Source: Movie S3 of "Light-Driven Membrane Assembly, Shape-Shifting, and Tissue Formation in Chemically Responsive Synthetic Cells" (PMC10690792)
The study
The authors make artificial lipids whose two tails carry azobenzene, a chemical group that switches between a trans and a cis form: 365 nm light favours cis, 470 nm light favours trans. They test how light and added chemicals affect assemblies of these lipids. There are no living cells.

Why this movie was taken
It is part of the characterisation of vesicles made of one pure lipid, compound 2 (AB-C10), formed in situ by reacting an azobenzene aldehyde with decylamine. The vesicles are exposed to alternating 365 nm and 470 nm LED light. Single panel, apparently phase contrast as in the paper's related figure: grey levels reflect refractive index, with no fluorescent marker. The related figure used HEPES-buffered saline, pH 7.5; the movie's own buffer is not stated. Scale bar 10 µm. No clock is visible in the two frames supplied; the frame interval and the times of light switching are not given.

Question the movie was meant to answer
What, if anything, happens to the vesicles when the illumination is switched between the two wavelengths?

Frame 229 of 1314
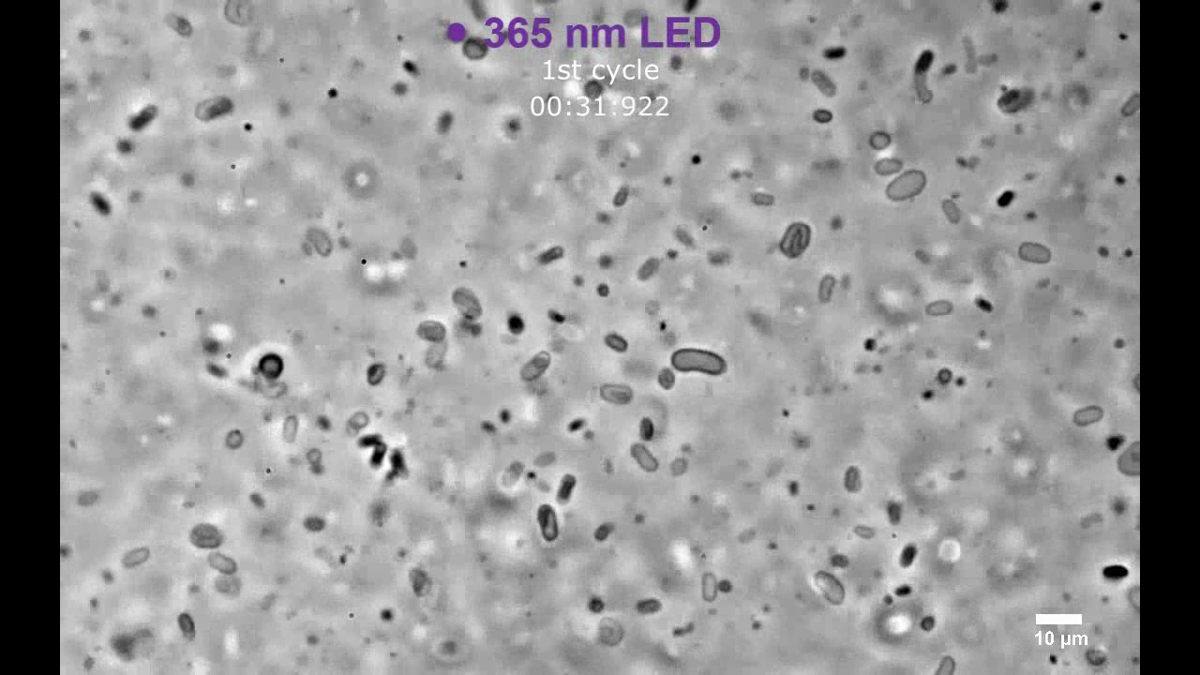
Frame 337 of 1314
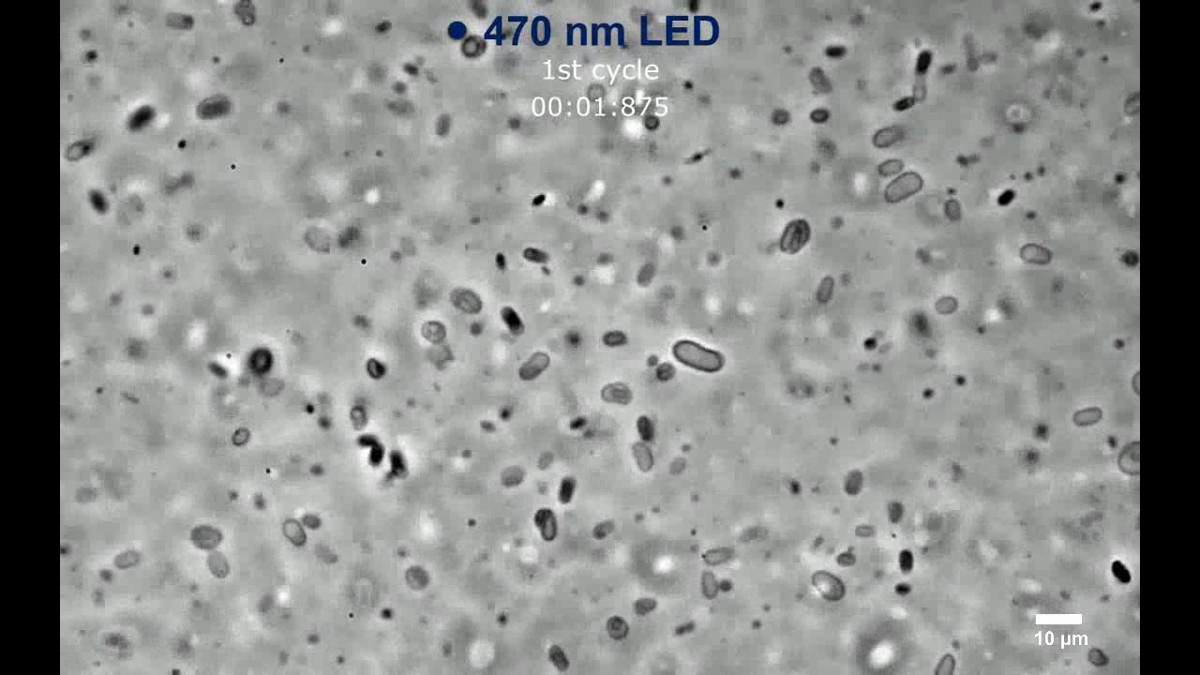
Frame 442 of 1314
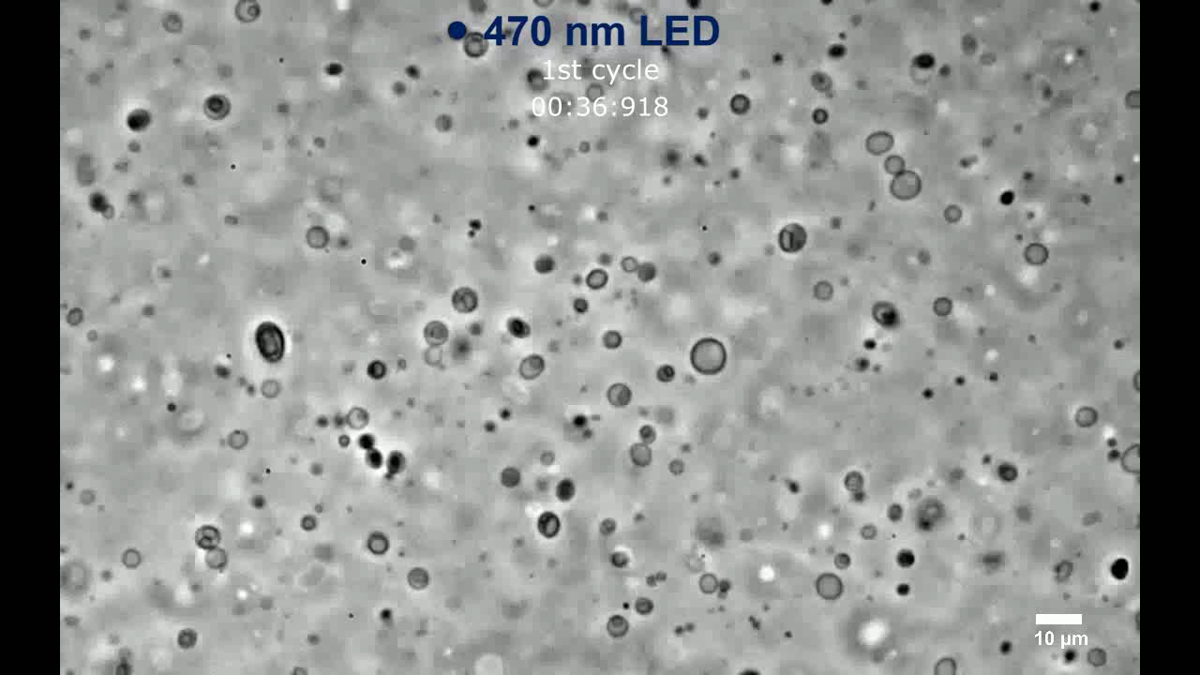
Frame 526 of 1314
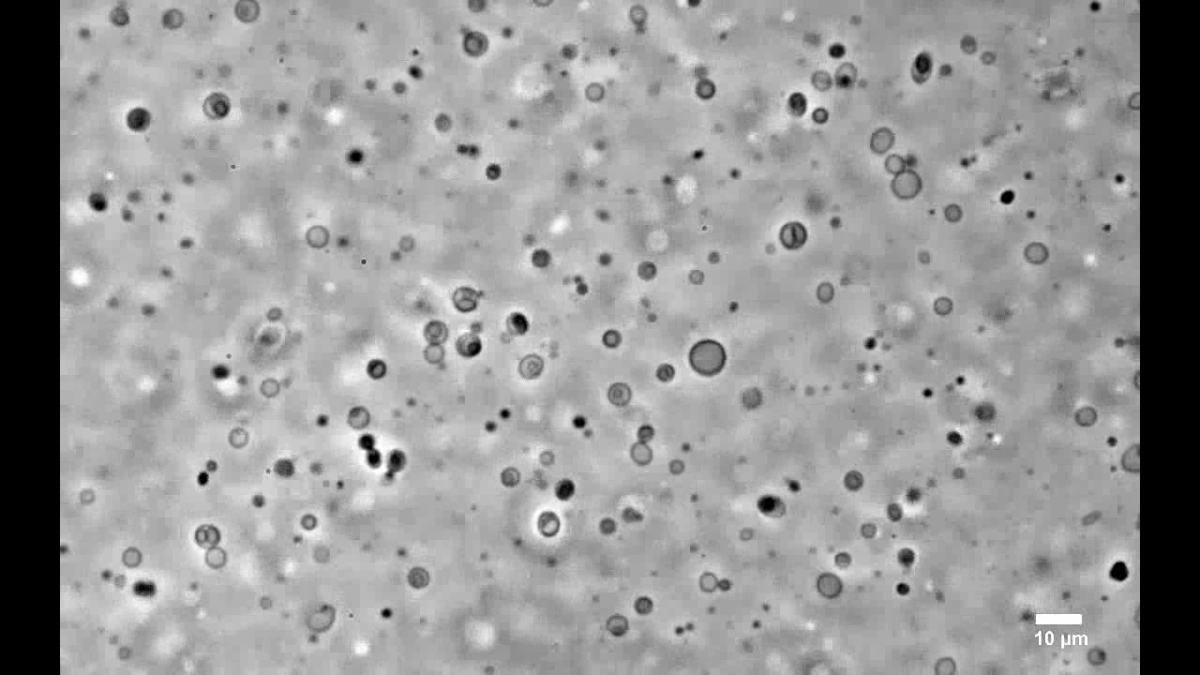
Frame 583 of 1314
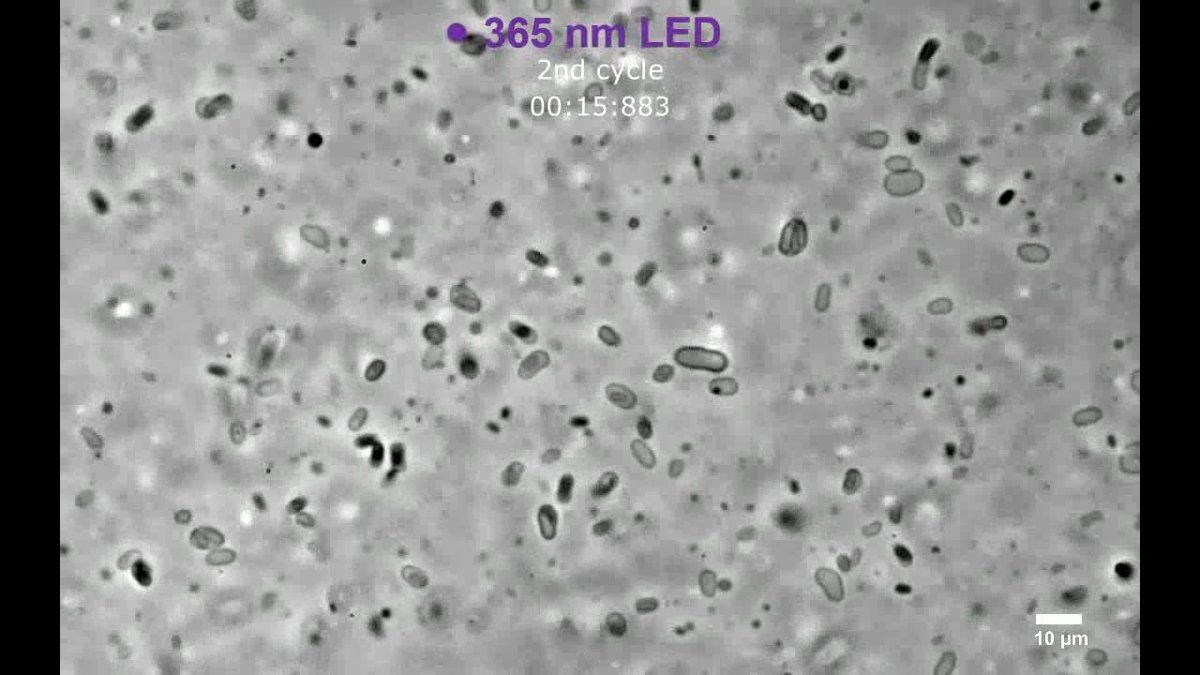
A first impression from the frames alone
Individual vesicles elongate along nearly the same axis in each 365 nm exposure, although they become round in between. The largest vesicle passes through a near-perfect circle twice (442-526, 834-936), yet its capsule points in nearly the same direction in cycles 1, 2 and 3. The mid-sized vesicle to its lower right repeats its own diagonal, and the nested vesicle at the left edge of the close-up repeats a different, opposite diagonal. Axes differ between vesicles, so one flow or light-polarisation direction does not explain them. A free fluid sphere should keep no axis and should also rotate: my estimate for an 8 µm sphere in water is tens of degrees per minute. The vesicles also hardly move. Either they are pinned to the glass or to neighbours and the contact selects the axis, or the membrane or an internal tether keeps an anisotropy hidden in the round state. Not all obey: a small vesicle near the upper right of the close-up swings between tilts. The notes do not mention this axis memory.

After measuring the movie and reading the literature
Pinned vesicles re-elongate along their old axes
In this one movie, 42 of 50 stationary light-switched lipid vesicles stretched along the same line, within 15 degrees, in all three exposures although they turned round or nearly round in between; an untested but likely reason is that they are stuck to something.

Limits first. This is one movie, and it concerns only vesicles that stay put. The contact that I think holds them was never imaged, and no other movie has a second light cycle.

Within those limits the observation holds. These lipid vesicles become rods under 365 nm light and spheres under 470 nm. Of 50 stationary vesicles that clearly elongate, 42 keep all three axes within 15 degrees, where shuffling gives about one. The mean change between exposures is 5-7 degrees against 43 for shuffled pairs, and different vesicles have different axes. Seventeen mobile tracks lose their orientation within about ten seconds.

Almost nothing is forgotten in between: frames a cycle apart differ by a median 10.3 degrees, frames about 37 s apart within one exposure by 9.3. Orientation wobbles in a fixed range rather than diffusing, as expected for held objects.

The words "become round" need narrowing. Of 44 vesicles measurable in both round phases, 30 stay slightly oval, with the oval along the later capsule. Only 8 are round by my strict limit. In those, the previous capsule predicts the next to 8 degrees and the leftover oval to 19; the capsule wins in 7 of 8. Yet 19 degrees is far better than chance, so leftover shape carries part of the information and may carry all of it below resolution. The largest vesicle is the clearest case against that: its leftover axis points elsewhere, yet its capsule repeats to 5 degrees.

The memory is of a line rather than an arrow. The vesicle's centre shifts along its axis on elongating, but of 16 strongly shifted vesicles only 5 kept the same direction, with 4 expected at random. Looser counts allow a weak bias.

I favour pinning by a non-circular or multiple contact (about 65%, inferred). Contents of one vesicle rearranged while its axis stayed, and one dense rod took a new axis as another vesicle lay near. Against this, visible neighbours do not predict axes (6 vesicles), and a point contact would let a capsule pivot. A symmetric anisotropy in a pinned membrane is the main rival.

The source paper's relevant text, Figure 3 and Figures S9, S11, S12 and S20 report aspect ratio and area, not axes. The nearest paper says photoswitched buds may form on different parts of a vesicle in different cycles (PMC6096984). I found no report of axis repeat, but its likely cause is ordinary adhesion.

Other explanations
1. Anisotropy in the membrane or lumen of a rotationally locked vesicle (domain, defect, tube, extra lamella): about 22%. For: aligned oval in 30 of 44. Against: thin-walled empty-looking vesicles also repeat, contents rearrange in one, polarity flips in 11 of 16. A symmetric hidden anisotropy is not excluded; it still needs pinning.

2. Residual ellipticity explains all: about 10%. For: aligned in 30 of 44; even in the 8 roundest it beats chance (18.9 vs about 44 deg). Against: previous capsule predicts better in 7 of those 8 and 13 of 14, though a noisy oval axis would also do worse, so this is not decisive.

3. Common flow, light direction or polarisation: about 1% (order 0.22).

4. Segmentation or tracking artefact: about 2%. Repeats are visible by eye; same-type measurement on mobile objects loses the axis; field drift is only about 3 px.

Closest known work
PMC6096984 (opened, passages) is nearest: vesicles with a water-soluble azobenzene go prolate and bud under UV, recover, and "the buds may form on different parts of the same vesicle" in different cycles. Same: repeated photoswitched symmetry breaking. Different: buds, another lipid, no axis measured, location said to vary. Left as new: measured axis repeat in stationary vesicles, with direction along the axis not repeating.

PMC10625111 (opened, passages): azo-PC vesicles; elongation mostly along an applied electric field; no axis memory in the passages returned.

PMC9780837 (opened, passages): up to 10 shape cycles in azobenzene-doped vesicles; no axis in the passages returned.

PMC10883059, PMC13597639 (listed only): vesicle adhesion. Red-cell shape memory is a recalled lead; searches 28 and 32 returned no matching paper.

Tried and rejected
Visible neighbours as general selector: 6 of 50, not aligned. Polarity memory: 5 of 16 keep direction, 4 expected; my looser counts before drift correction were 46 of 78 pairs same and 18 of 46 vesicles same sign in all three against 11.5 by chance, small shifts included, so a weak polarity bias is not excluded. End-anchoring in every vesicle: distribution not two-peaked. Residual ellipticity as sole cause: weaker predictor in the roundest but not excluded. Failed runs: a check printed nothing, a check and the end of a check crashed; redone. Phase correlation was unusable because its reference was a near-blank early frame; drift was taken from round positions.

